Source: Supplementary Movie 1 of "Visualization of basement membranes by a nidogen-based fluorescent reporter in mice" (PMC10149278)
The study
The authors make fluorescent versions of human nidogen-1, a secreted protein of basement membranes (thin extracellular sheets under epithelia), and test them as imaging probes in mouse embryoid bodies and in reporter mice.

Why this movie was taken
It is part of the in vitro test of the purified recombinant protein Nid1-EGFP. Mouse ES cells (line EB5) were grown in suspension without LIF, with 25 µg/ml Nid1-EGFP in the culture medium, so that they aggregated and differentiated into embryoid bodies. The cells do not make the probe themselves; green reports the added protein. One live embryoid body, held in a small agar well, was filmed by confocal microscopy from day 7 of differentiation, in a single optical plane. Left: EGFP fluorescence alone. Right: the same green signal merged with the phase-contrast image (grey). Individual cell layers are not separately marked. Images were taken every 20 min for 24 h. No clock or scale bar is visible in the frames seen.

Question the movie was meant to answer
Where in the embryoid body is the Nid1-EGFP signal, and does its distribution or extent change over time?

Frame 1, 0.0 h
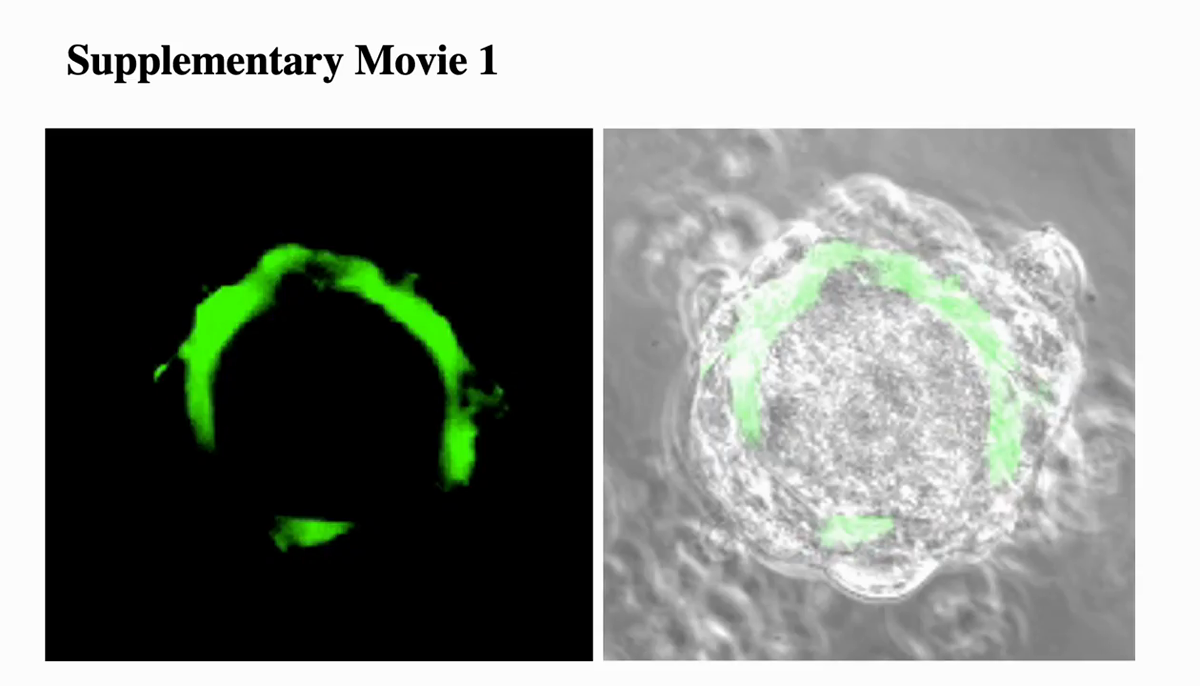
An embryoid body is a ball of differentiating ES cells that mimics the early embryo. From other work, its surface cells become primitive endoderm, which secretes laminin and type IV collagen. These assemble into a basement membrane beneath the endoderm, and the inner cells in contact with it polarise into an epiblast-like epithelium. Nidogen-1 binds both laminin (through the γ1 chain) and collagen IV, helping to link the two networks. Here the cells received ready-made Nid1-EGFP in the medium, so the signal shows where the added protein has been retained, and the movie asks whether those sites spread or rearrange.

At day 7 this body already holds a substantial deposit of probe. Nid1-EGFP follows the boundary between the granular core and the lumpy outer cell layer, where a sub-endodermal basement membrane would lie, although no layer marker confirms this. The core shows no detectable signal and the outer surface almost none, which argues for selective binding over general uptake. The ring is incomplete: a long arch and a separate patch are divided by gaps, so matrix may be missing there, poor in binding sites or outside the focal plane. Short spurs enter the outer layer, probably matrix between its cells. The band is far thicker than a single basement membrane, suggesting piled-up or obliquely cut matrix, broadened by bright display.

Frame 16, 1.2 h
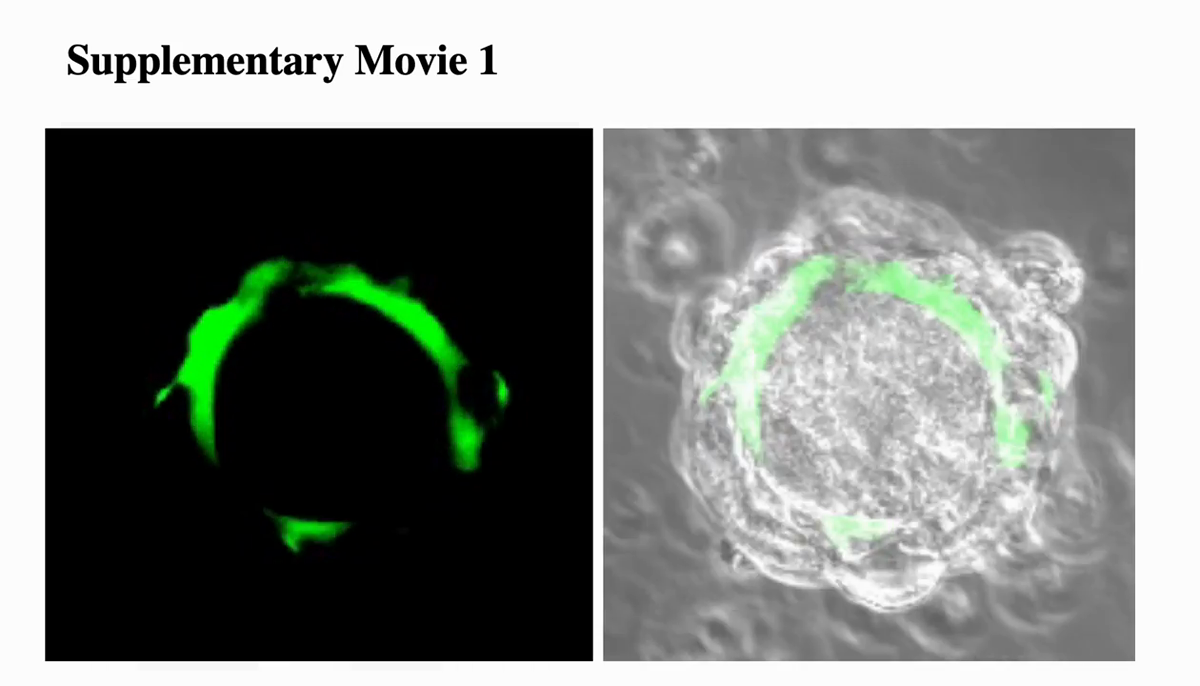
The matrix deposit holds its place while the outer cells shift around it. The opening image is held on screen, so this stretch covers only two 20-min imaging steps. Across them, Nid1-EGFP stays at the core's edge in the same arch and separate patch, as expected if the probe is anchored in a matrix network. No new stretch of boundary is clearly labelled, and the core still shows no signal.

The changes are local and occur over both steps. The arch narrows somewhat, its weak point at the crest becomes clearer, and it thins on the flank beside a bulging outer lobe. There, the ragged spur becomes a small crescent near the surface, separated from the band by an unlabelled, cell-sized space. Outer cells moving or rounding up could be carrying and bending the matrix between them. However, the phase-contrast detail of the whole body changes too, so a slight tilt or focus shift could also explain the thinning, which is not evidence of matrix breakdown.

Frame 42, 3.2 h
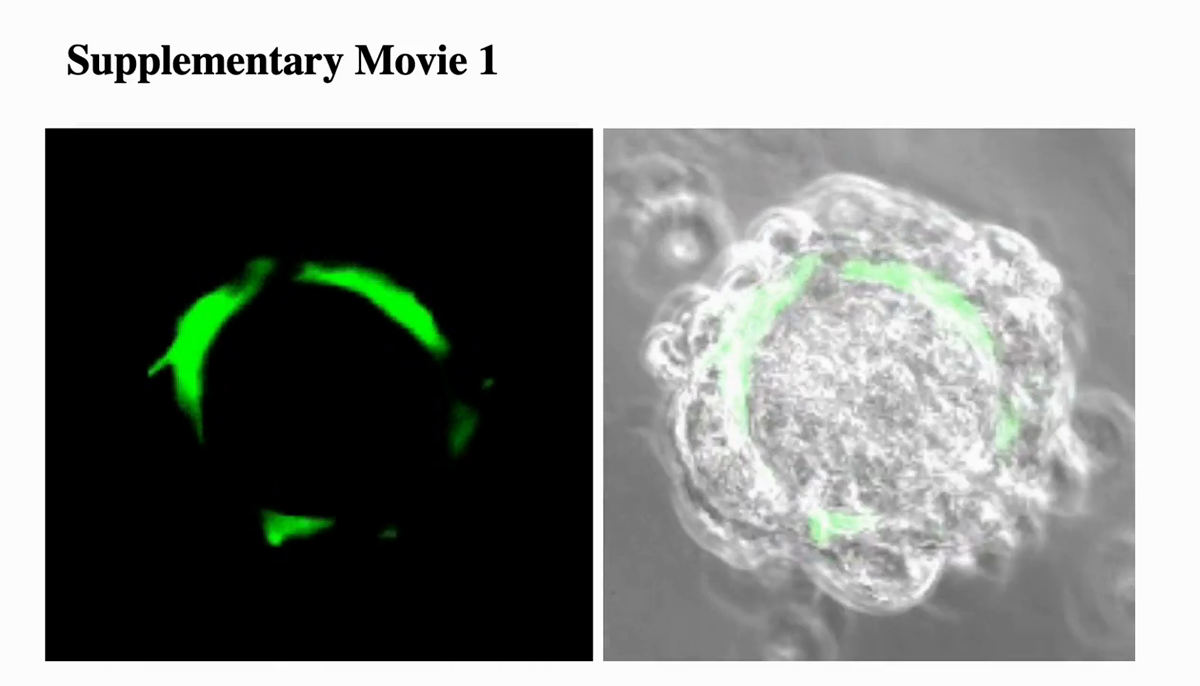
The matrix deposit is losing continuity in this plane, mainly on one flank, while the rest of the ring holds. Beside the bulging lobe, the surface crescent first rejoins the band as a forked strand, so the crescent and band were probably parts of one folded sheet rather than separate deposits. The fork then dims to a faint patch and a speck, and the neck joining it to the arch thins to a thread and disappears. The gap at the crest also opens fully.

The opposite arm, its spur and the separate patch remain bright, so uniform bleaching or probe loss is an unlikely cause, although display saturation could hide some fading there. Outer cells keep reshaping and the body shifts slightly, so they may be stretching the matrix or tilting it out of focus. Local proteolysis is possible but untested. A tiny speck appearing along the unlabelled boundary is too weak to show new assembly, and the core remains unlabelled.

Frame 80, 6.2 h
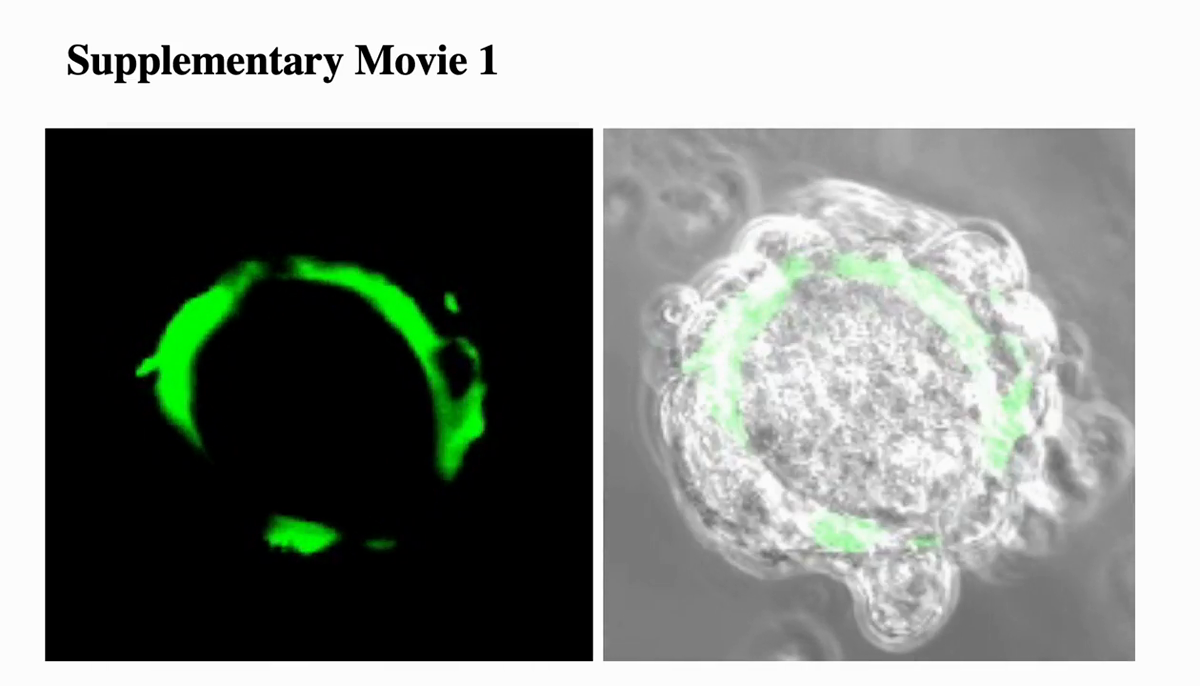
The flank that had lost its label regains it, so the earlier dimming there was not lasting matrix loss. After a low point at about 3.8 h, Nid1-EGFP brightens in the faint patch, then a thin neck reconnects it to the arch by about 4.7 h and thickens. An outer strand then curves around an unlabelled, roughly cell-sized space, nearly closing a loop by 6.2 h, with a separate fleck beyond it in the outer layer. The loop probably outlines an outer cell, or small group, bordered by matrix.

Because this resembles the earlier forked strand, the same folded sheet may be returning to focus. The small speck along the unlabelled boundary also vanishes at about 4.5 h and is back by 5.6 h, which fits matrix passing through the plane. Gradual brightening could also include fresh probe binding or new matrix; one plane cannot separate these.

The crest gap is now only faintly bridged. Between 5.2 and 5.7 h, the lobe beside the separate patch rounds into a narrow-necked bud as that patch broadens, consistent with outer-cell rearrangement or a tilt of the body. The core remains unlabelled.

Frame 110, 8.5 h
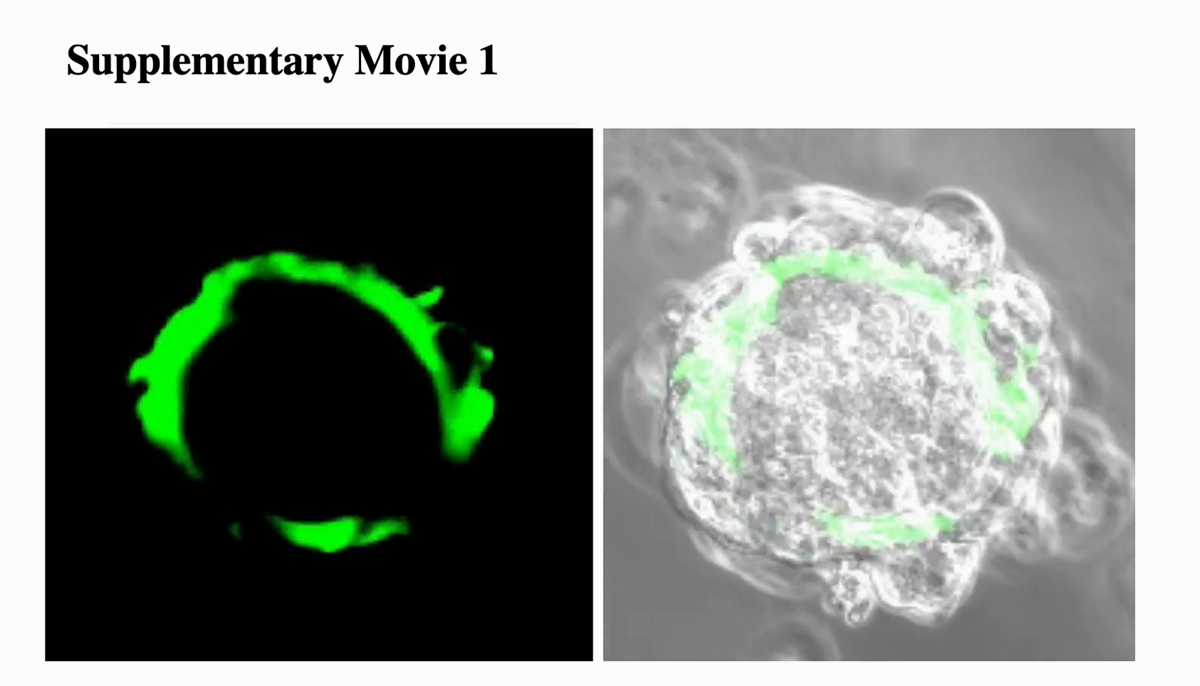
The matrix ring becomes more continuous at several separate places. At the crest, the faint bridge thickens until Nid1-EGFP spans the former gap, so that break was not a permanent lack of matrix. Along the opposite boundary, the small speck lengthens over about two hours and joins the main patch by 8.5 h, when a faint new speck appears on the patch's other side. Slow, local growth would fit matrix assembly with further probe binding. The outer cells' phase-contrast detail changes little during these hours, including at the last joining, so an abrupt focus jump is unlikely, though a slow drift or tilt could still contribute.

Outer cells keep remodelling. The isolated fleck draws in and joins the arch as a spur, consistent with matrix between outer cells, while the loop's outer strand thins and breaks as the flank below it thickens. The bud flattens back onto a broad base, with small rounded bodies beside it, perhaps blebs or shed cells. The core still shows no label.

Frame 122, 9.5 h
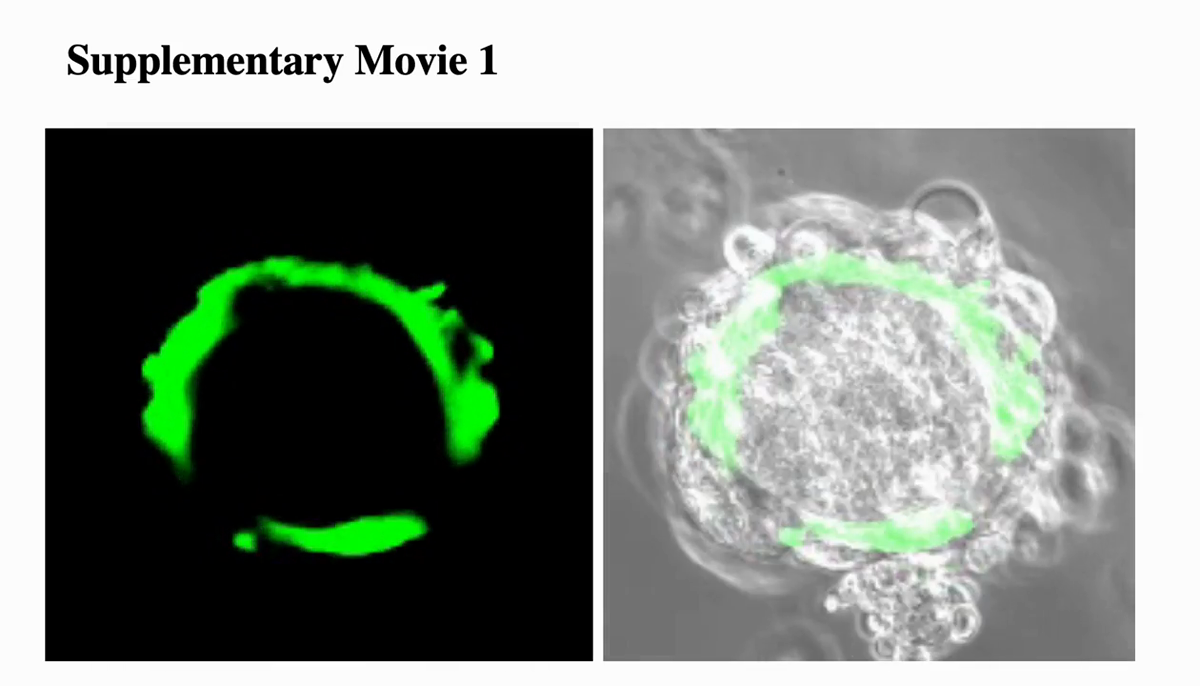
The matrix beneath the bud fills in while the outer cells outside it change shape sharply. Nid1-EGFP closes the weak join in the separate patch by 8.9 h, making one smooth, thicker band. The neighbouring speck brightens steadily and almost meets the band by 9.5 h. Growth over successive frames fits matrix assembly or further probe binding, but the body also shifts, so more of the existing sheet could be entering focus. The larger gaps to both arms stay unlabelled.

The bud swells outward, then between 9.2 and 9.5 h takes on the look of a cluster of small round bodies. This could be blebbing, perhaps with some cells dying or being shed, but no death marker was used and a change of focus through the bud could contribute. The cluster carries no detectable probe, so the matrix stays at the core boundary and the probe is not simply soaked up by rounded outer material.

On the flank, the loop's outer strand thickens again and its unlabelled space shrinks, probably as the enclosed outer cells move or the fold tilts.

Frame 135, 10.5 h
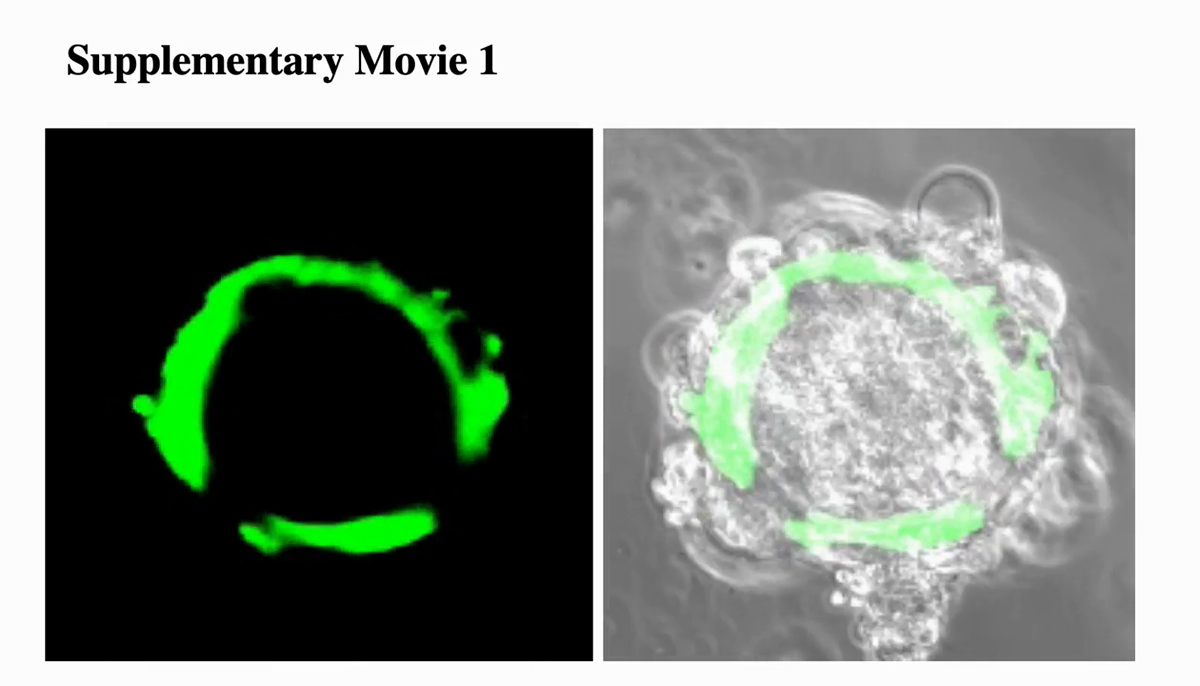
The matrix consolidates along part of the core boundary while the outer layer starts to bleb at a second site. The speck joins the band beneath the bud by 10.0 h and stays joined. The arm opposite the looped flank loses its lobed outline and its faint lower tip becomes solidly labelled, slightly narrowing the gap to that band. Added matrix or probe binding could do this, but the arm's outline changes abruptly, within one imaging step at about 10 h, as the neighbouring outer cells bulge, so local cell movement or a tilt is at least as likely.

Outside this arm, the smooth surface gives way to a rounded bleb, then a granular cluster, resembling the bud's earlier change. A nearby bead of Nid1-EGFP appears by 10.2 h and brightens, perhaps a matrix fragment between outer cells or probe held by one cell. The older cluster narrows, still unlabelled.

On the looped flank, the outer strand breaks at its upper end and the band thins, again reshaping the fold. The core remains unlabelled.

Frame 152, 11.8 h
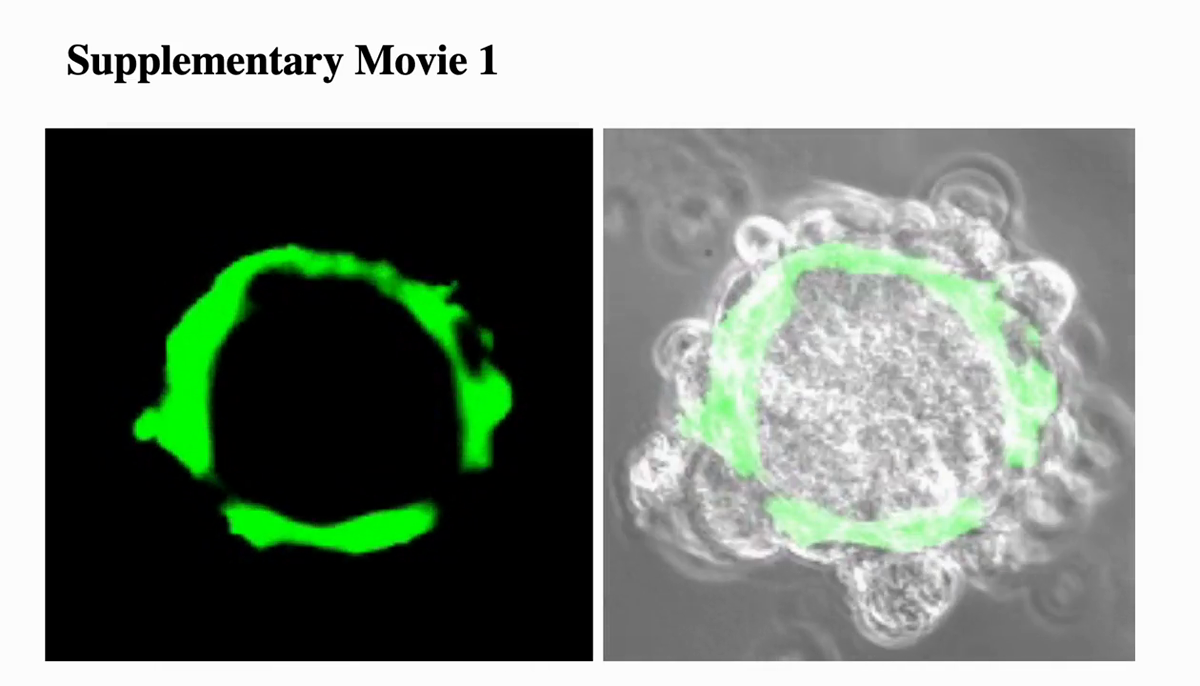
The matrix is close to closing one of its two remaining gaps. The band beneath the bud thickens at its end facing the arm opposite the looped flank and extends toward it. From 11.6 h a faint thread of Nid1-EGFP leaves that arm's tip, almost bridging the break by 11.8 h. This gradual filling fits matrix assembly or further probe binding, though the simultaneous thinning at the crest is what a slight tilt would also give. The gap beside the looped flank stays open.

The bead outside the arm joins it by 11.0 h as a broad-based spur, so it was probably matrix extending between outer cells rather than probe held by one cell. On the looped flank, the detached outer fleck fades while the tissue beside it still shifts.

The bud's granular cluster becomes a compact, rounded, unlabelled ball by 11.0 h, and the newer cluster outside the arm also rounds up for a time before looking granular again. Neither is simply disintegrating, so these outer cells are probably rounding and blebbing in place. The core remains unlabelled.

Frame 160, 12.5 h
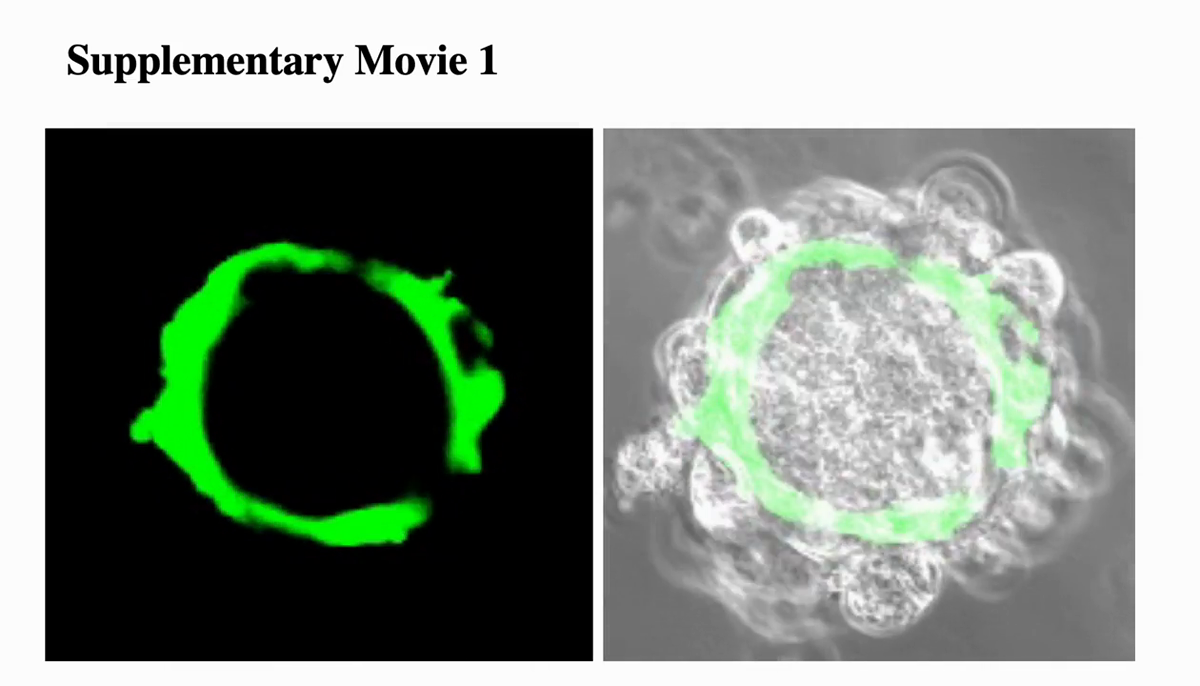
The matrix closes one of its two main gaps, leaving Nid1-EGFP as a single C-shaped sheet around most of the core. The thread between the arm opposite the looped flank and the band beneath the bud becomes a mottled bridge by 12.2 h, then a solid, smooth band by 12.5 h. As it fills, the band's blunt end thins into the join, so existing matrix is probably being drawn into line or tilted into focus. New assembly or probe binding may add to it, but filling within about 40 minutes while the crest thins almost to a break favours a tilt. That thin spot lies on the crest's side toward the looped flank, not where the earlier crest gap was, which stays well labelled. The gap beside the looped flank stays open.

On that flank, the fading fleck brightens again and regains a faint link to the arch, so its dimming was not permanent loss. Outside the newly closed join, the granular cell cluster sits farther out on a narrower attachment, perhaps being shed, and carries no label. The core remains unlabelled.

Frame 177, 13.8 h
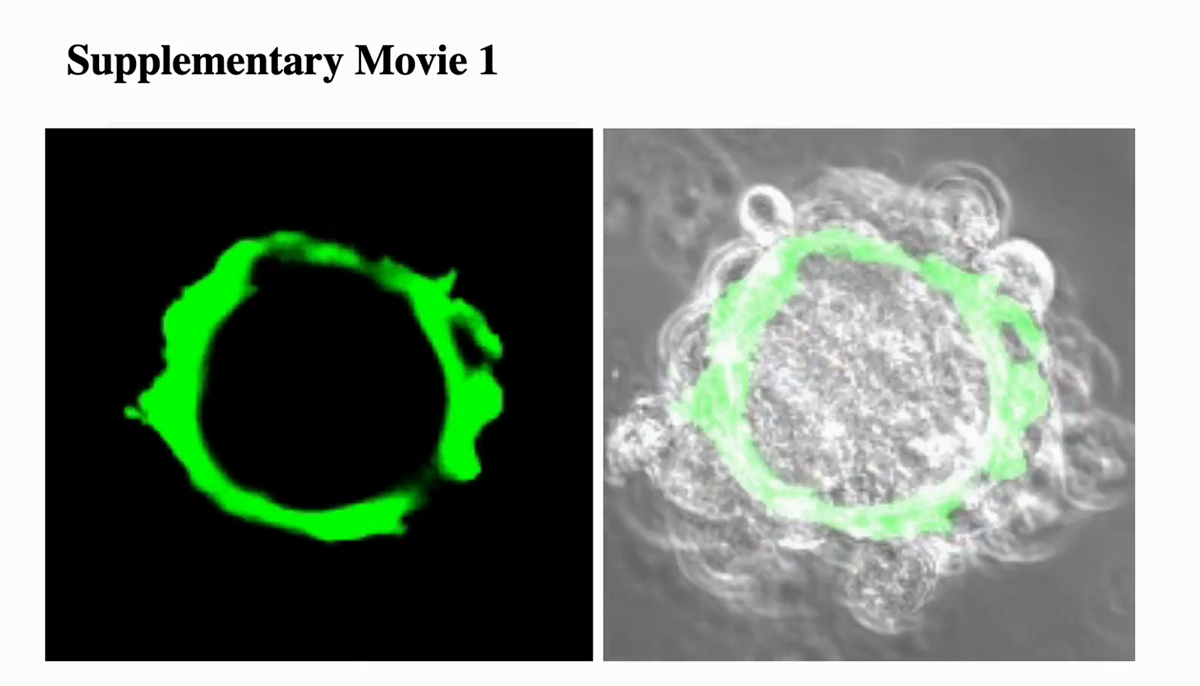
The matrix now comes close to encircling the core in this plane. The last open gap, beside the looped flank, stays dark until 13.6 h. A faint wisp of Nid1-EGFP then spans most of it by 13.8 h, running from the tapered end of the band beneath the bud toward the flank. This could be a thin first deposit or existing matrix moving into focus; the outer cells' phase-contrast detail changes no more than usual at this step, so it does not decide between them.

The crest is weak at two separate sites. Where the original gap lay, the sheet turns mottled from about 13.2 h, while the newer narrow break toward the looped flank is faintly filled by 13.8 h.

The newer join shows a notch at 12.9 h but is smooth again by 13.2 h, so that connection persists. On the looped flank, the outer strand brightens and thickens steadily from the arch, nearly enclosing the unlabelled space again, as expected for a recurring fold around outer cells. The opposite spur sharpens from a knob to a thin filament beside the granular cluster, perhaps stretched by moving cells. The core remains unlabelled.

